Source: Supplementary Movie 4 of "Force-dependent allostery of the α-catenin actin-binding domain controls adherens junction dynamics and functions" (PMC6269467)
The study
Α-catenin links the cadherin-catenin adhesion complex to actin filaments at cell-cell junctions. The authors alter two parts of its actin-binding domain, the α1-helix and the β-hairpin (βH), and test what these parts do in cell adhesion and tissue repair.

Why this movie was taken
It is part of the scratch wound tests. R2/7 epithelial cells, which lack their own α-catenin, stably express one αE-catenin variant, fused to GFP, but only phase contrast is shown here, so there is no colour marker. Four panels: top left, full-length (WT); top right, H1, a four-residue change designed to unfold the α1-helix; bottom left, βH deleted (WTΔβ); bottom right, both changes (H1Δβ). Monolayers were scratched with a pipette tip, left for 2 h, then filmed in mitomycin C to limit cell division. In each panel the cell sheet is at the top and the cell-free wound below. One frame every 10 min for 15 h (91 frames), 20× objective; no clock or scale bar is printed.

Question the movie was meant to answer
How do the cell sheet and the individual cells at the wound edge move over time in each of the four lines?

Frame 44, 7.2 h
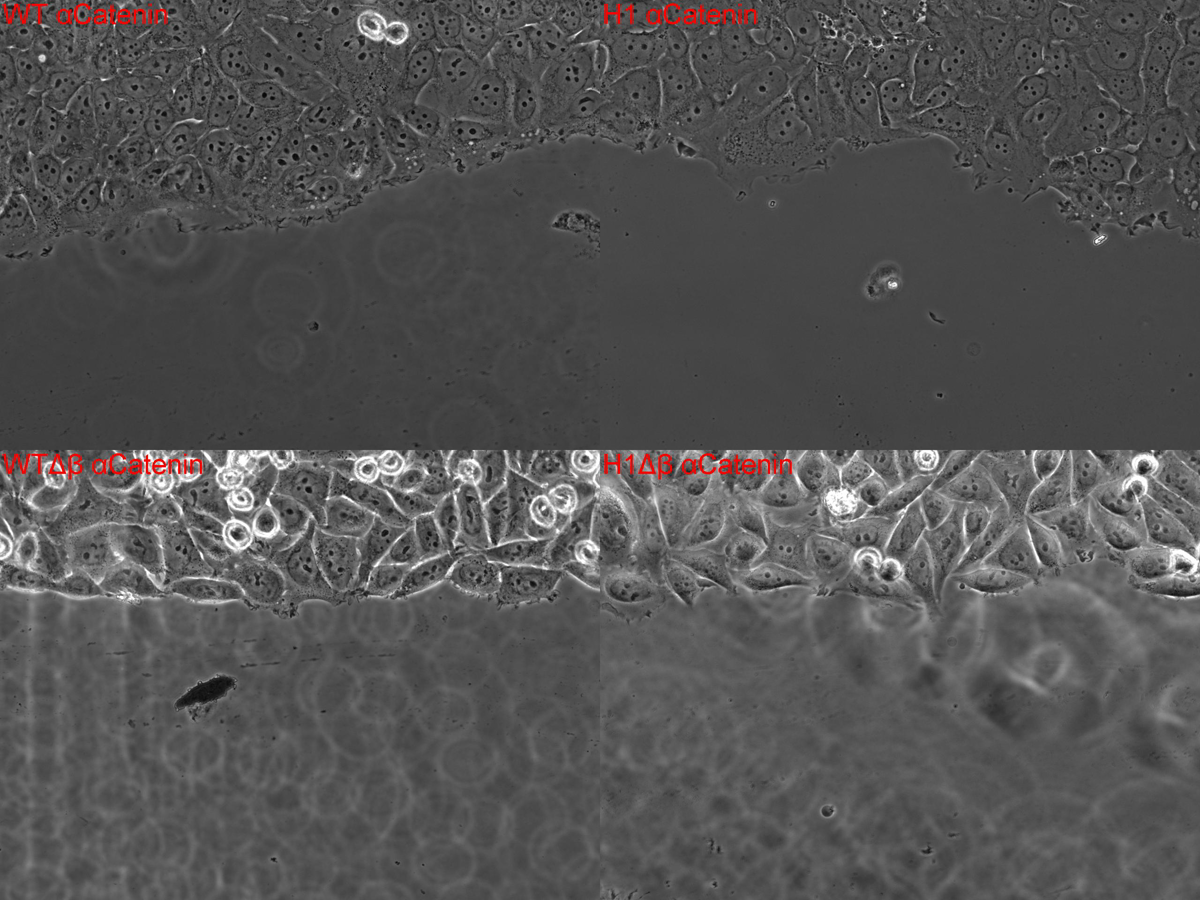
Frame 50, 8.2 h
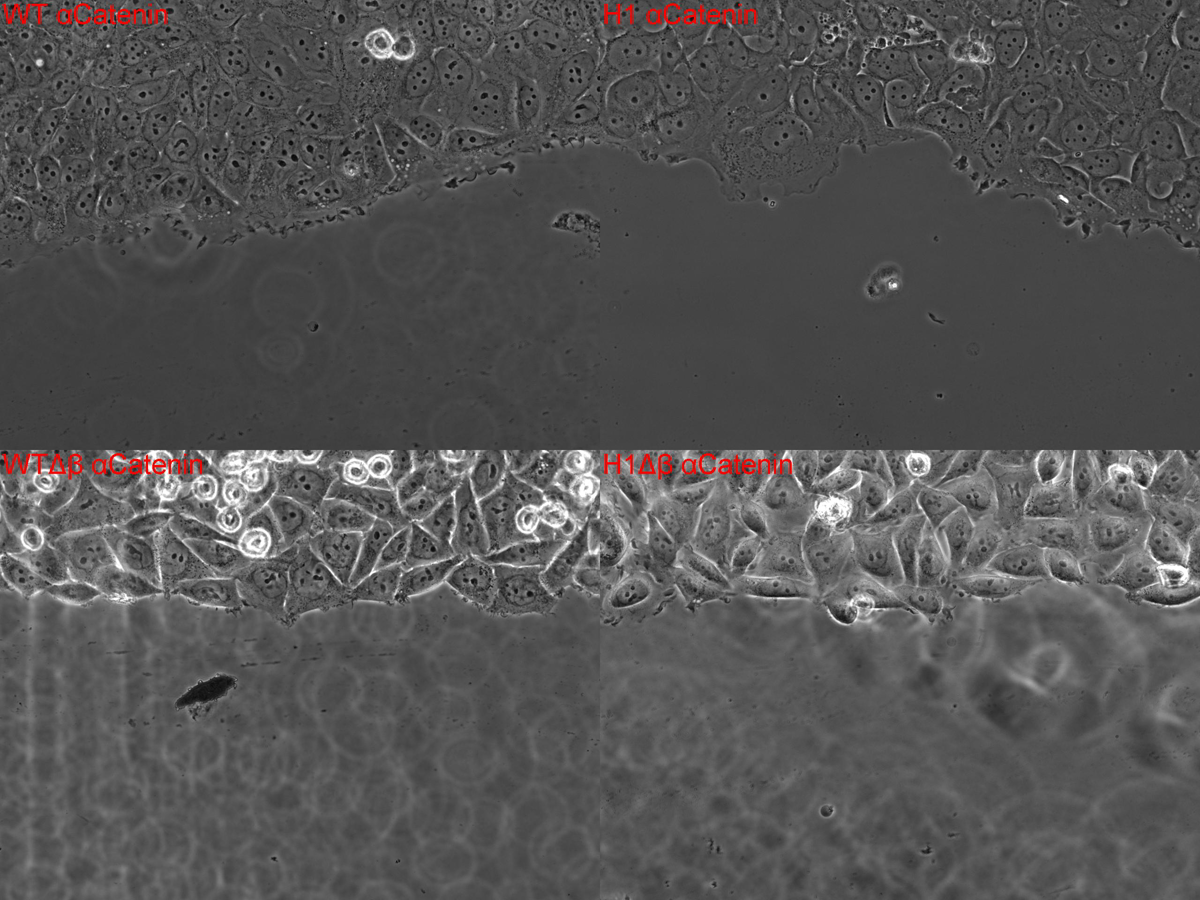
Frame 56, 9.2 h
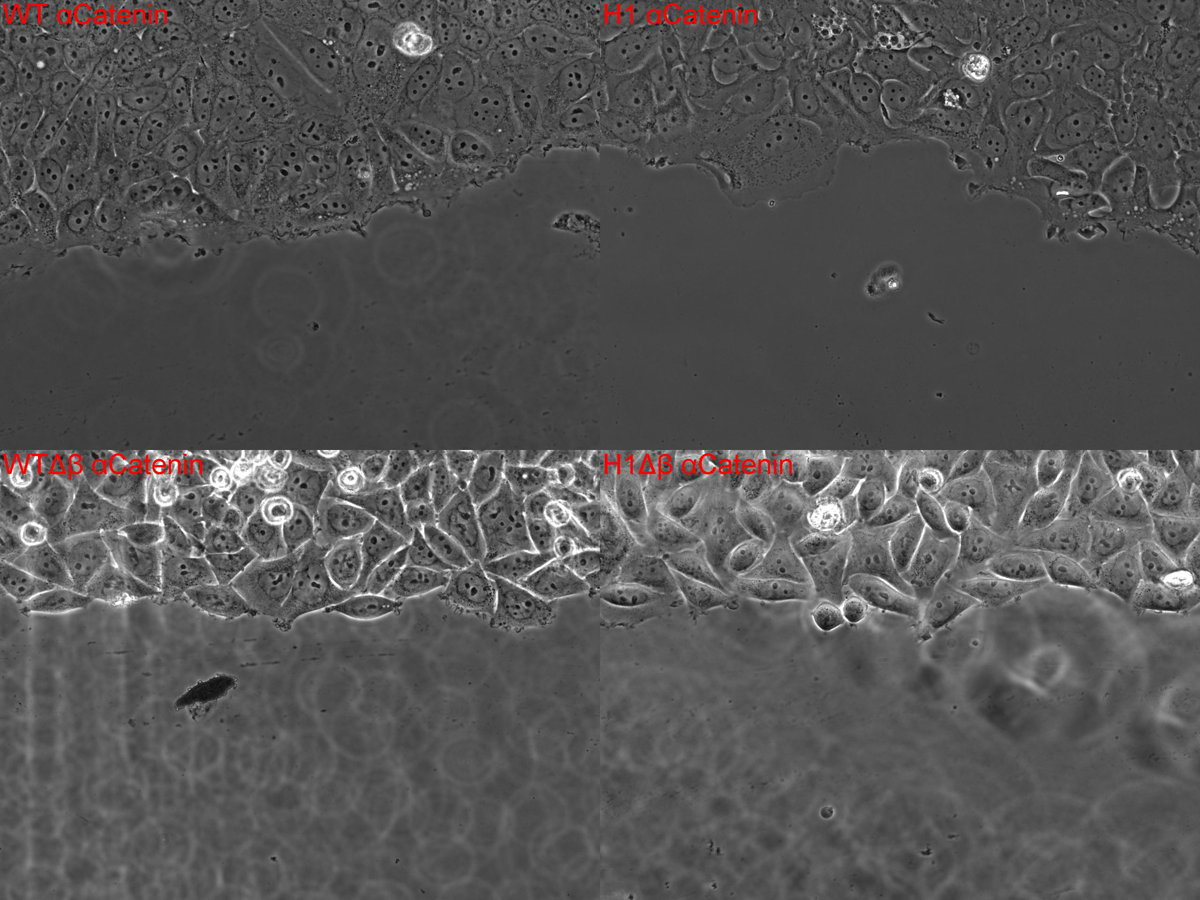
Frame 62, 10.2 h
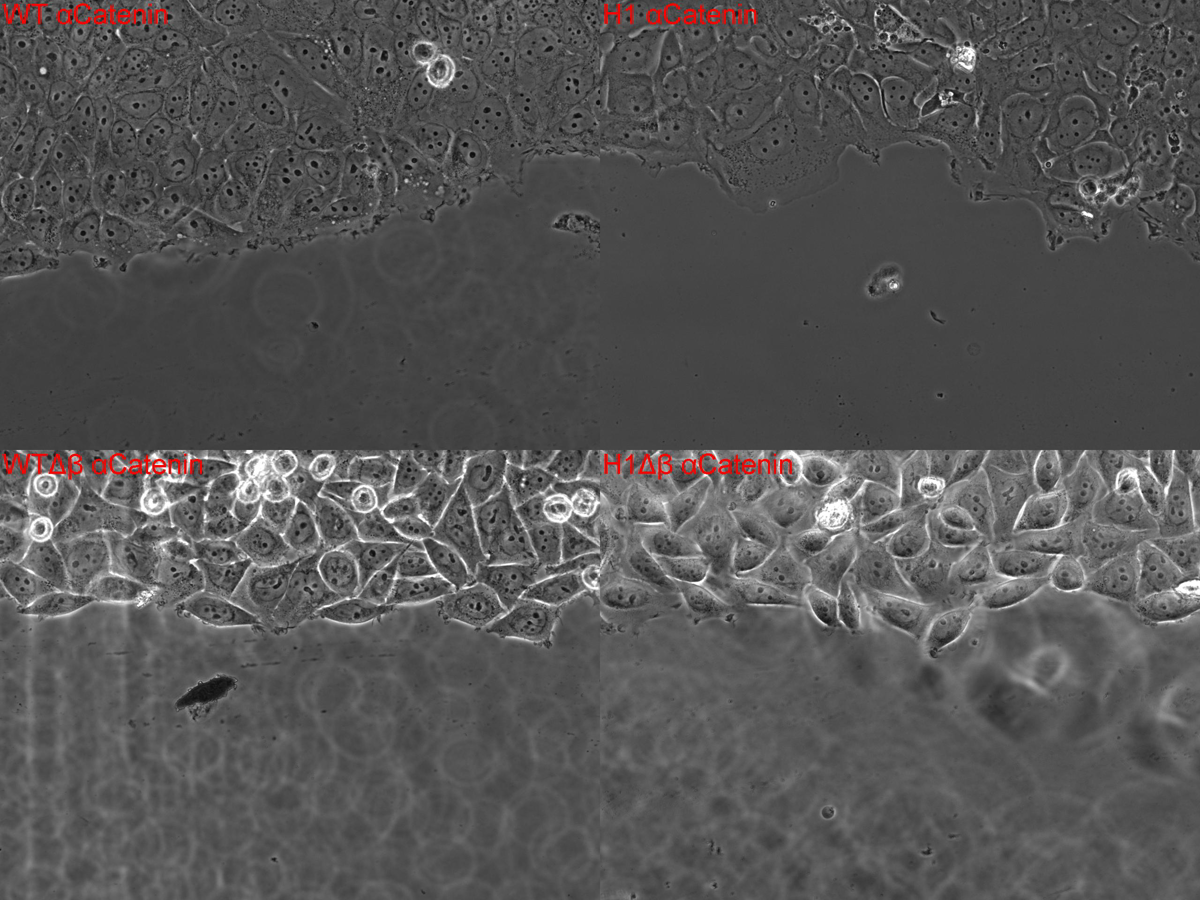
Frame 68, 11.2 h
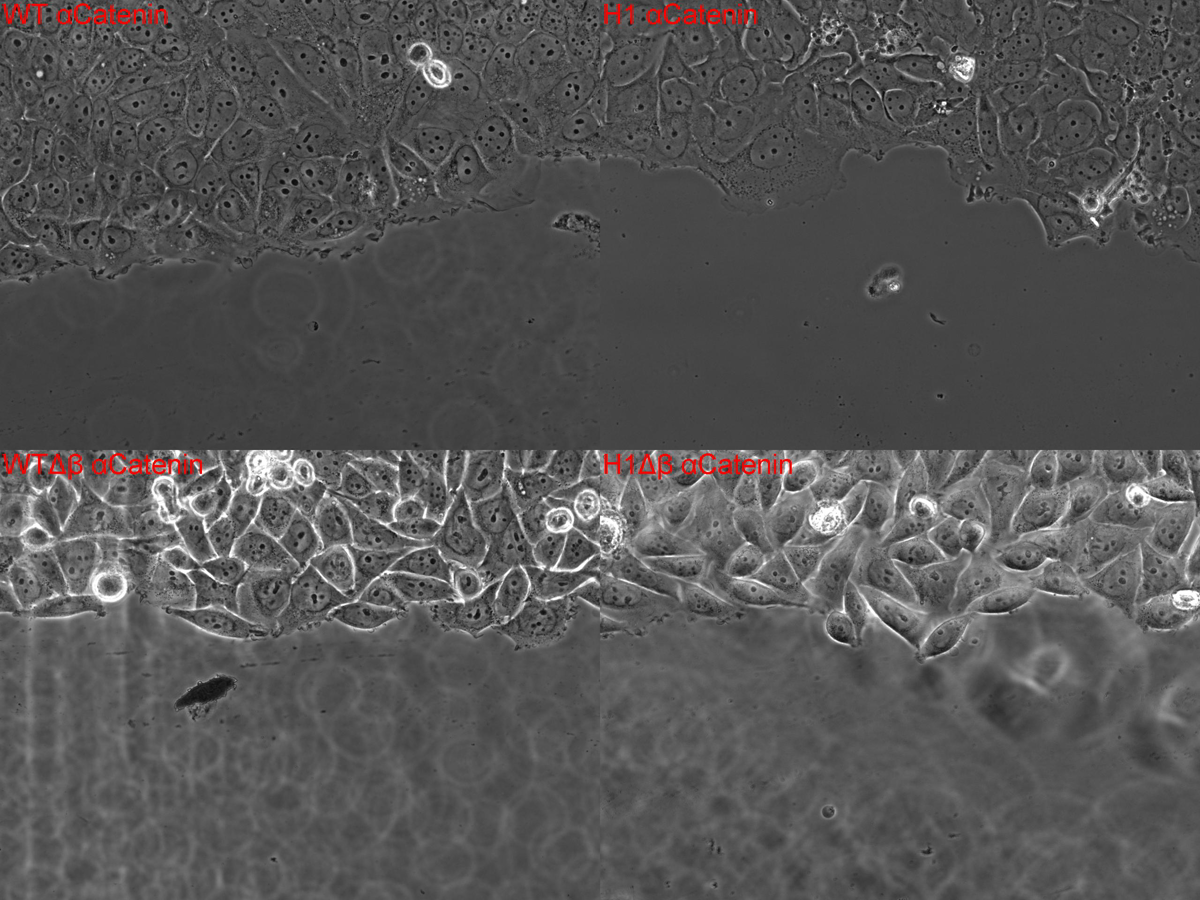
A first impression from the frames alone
H1 front keeps pace early, then stalls while its cells keep moving and mostly stay joined. The frames show H1 gaining ground about like WT over the first 3 h. It slows from about 7 h and gains least of the four lines after 8.2 h, although its cells still protrude, fold and shift along the wound and most contacts hold. This looks like lost direction rather than lost motility, and it appears only after hours of normal advance. Other work links α1-helix unfolding to stronger actin binding under load. My guess is that over-stable junction-actin links gradually stop cells from rearranging toward the wound. Local deaths, debris and the single field are competing causes.

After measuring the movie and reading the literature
Mutant wound edge starts normally, then slows
In the one H1 α-catenin wound filmed, the edge advanced about as fast as the normal line for 3 hours and then slowed strongly although cell speed did not fall overall; the paper's own averaged wound-closure plot already shows the slowdown.

A wound edge advances only if its cells move and agree on a direction. The first reader thought the H1 α-catenin line lost direction after hours of normal advance. What could not be tested comes first: there is one H1 field, no replicate with time-resolved direction, and no measure of junction force. Two tests came out against the stronger reading: growing loss of direction is not specific to H1, and it is not uniform along the H1 edge.

The front behaviour itself is real. H1 gained 9.1 px/h in the first 3 h (WT 8.7) but only about 2.7 px/h after 7 h, while WT held about 8 and then 11; after 8.2 h H1 was the slowest line. The rate fell in 6 of 8 column blocks in H1, against 3 of 8 in WT. Drift is too small to explain it. The arched hollow named by the reader lagged from the start and then sped up, and one lobe contact opened.

Cells behind the edge did not slow overall (10.35 to 10.22 px/h), while wound-ward speed halved and alignment fell in 6 of 8 blocks (cosine 0.41 to 0.23, CI of the change -0.38 to -0.01); WT hardly changed. Dense flow agreed. But the loss sits mainly on the right, mid-field alignment rises, and on the left the front stalled at 8.5-11 h with lower speed rather than lost direction. H1Δβ also lost alignment, in 8 of 8 blocks, without a comparable stall. H1 also tended to be less aligned than WT early. Poor aim is thus the likeliest, not the only, proximate cause (about 60%). Debris on the right appears at about 9.5 h, after alignment there had dropped at 6-8.5 h, so it did not start the slowdown but may worsen it. Exhausted spreading of edge cells may contribute.

The paper already holds the result. Fig. 3e, from more than 35 fields, shows the H1 curve starting near the WT slope and bending, about 1.2%/h before 7 h and 0.7%/h after (my reading). Fig. 3f reports unchanged velocity and poorer persistence. Supp. Fig. 9b,c shows this field and sideways vectors. The text proposes unproductive tugging and failed junction rearrangement. I found no comment on the bend.

Over-stable junction-actin links remain untested here. A later paper finds the actin-bound conformation goes with more junction turnover, not less. The most relevant 2024 paper could not be opened. What is left, a direction defect that worsens with time, rests on 1 of 1 field and has counts against it.

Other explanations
1. Local deaths and debris as main cause in this field. For: the largest late losses of direction are on the debris side and the lowest cosine there (0.02) follows debris. Against: front slowing and the first drop in direction on the right precede it; the left segment slows without edge debris; Fig. 3e pools >35 fields. Main cause about 12%; partial contribution on the right about 60%.
2. Early advance is edge-cell spreading that runs out. For: early H1 front 9.1 px/h exceeds wound-ward motion behind it, 4.6; the left lobe spreads and then stops at 8.5-11 h. Against: WT has an early gap too (8.7 against 6.0) without stalling. Main cause about 20%, contributor about 50%.
3. Field, density or starting-shape effect. For: one field per line; H1 and WT differ in both. Against: Fig. 3e. About 6%.
4. Segmentation or drift. Against: drift at most 2 px, visible by eye. About 2%.

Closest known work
PMC6269467 (source, opened): nearest. Same mutant and field; plots the slowing and reports equal speed, lower persistence and sideways vectors. Left over: no time-resolved direction.
PMC12402239 (opened at passages): conformational change in the α-catenin ABD during junction maturation; the actin-bound form goes with increased, not decreased, protein turnover at junctions, which speaks against simple over-stable links. No H1 wound time course in those passages.
PMC11744050 (opened at passages): phospho-mutants in mitosis; cites Quinn et al. 2024.
PMC11151094 (Quinn 2024; tried, not openly available): by title, α-catenin unfolding mutants, epithelial strength and sheet migration; overlap possible, unknown.
PMC9402232 and PMC8729784 (not opened, abstract openings only): catch-bond mechanism; VE-cadherin-α-catenin fusion.

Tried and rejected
- Coarse segmentation overshot on out-of-focus rings; replaced.
- First flow run gave no output; rerun.
- Debris as the sole cause: rejected on timing and left-side slowing, but kept as a contributor.
- 'Growing direction loss is H1-specific and uniform': tested and dropped.
- Movie 3 as replicate: too short and too late.
- Front sinuosity: did not separate H1.
- No conversion to micrometres (no printed scale).

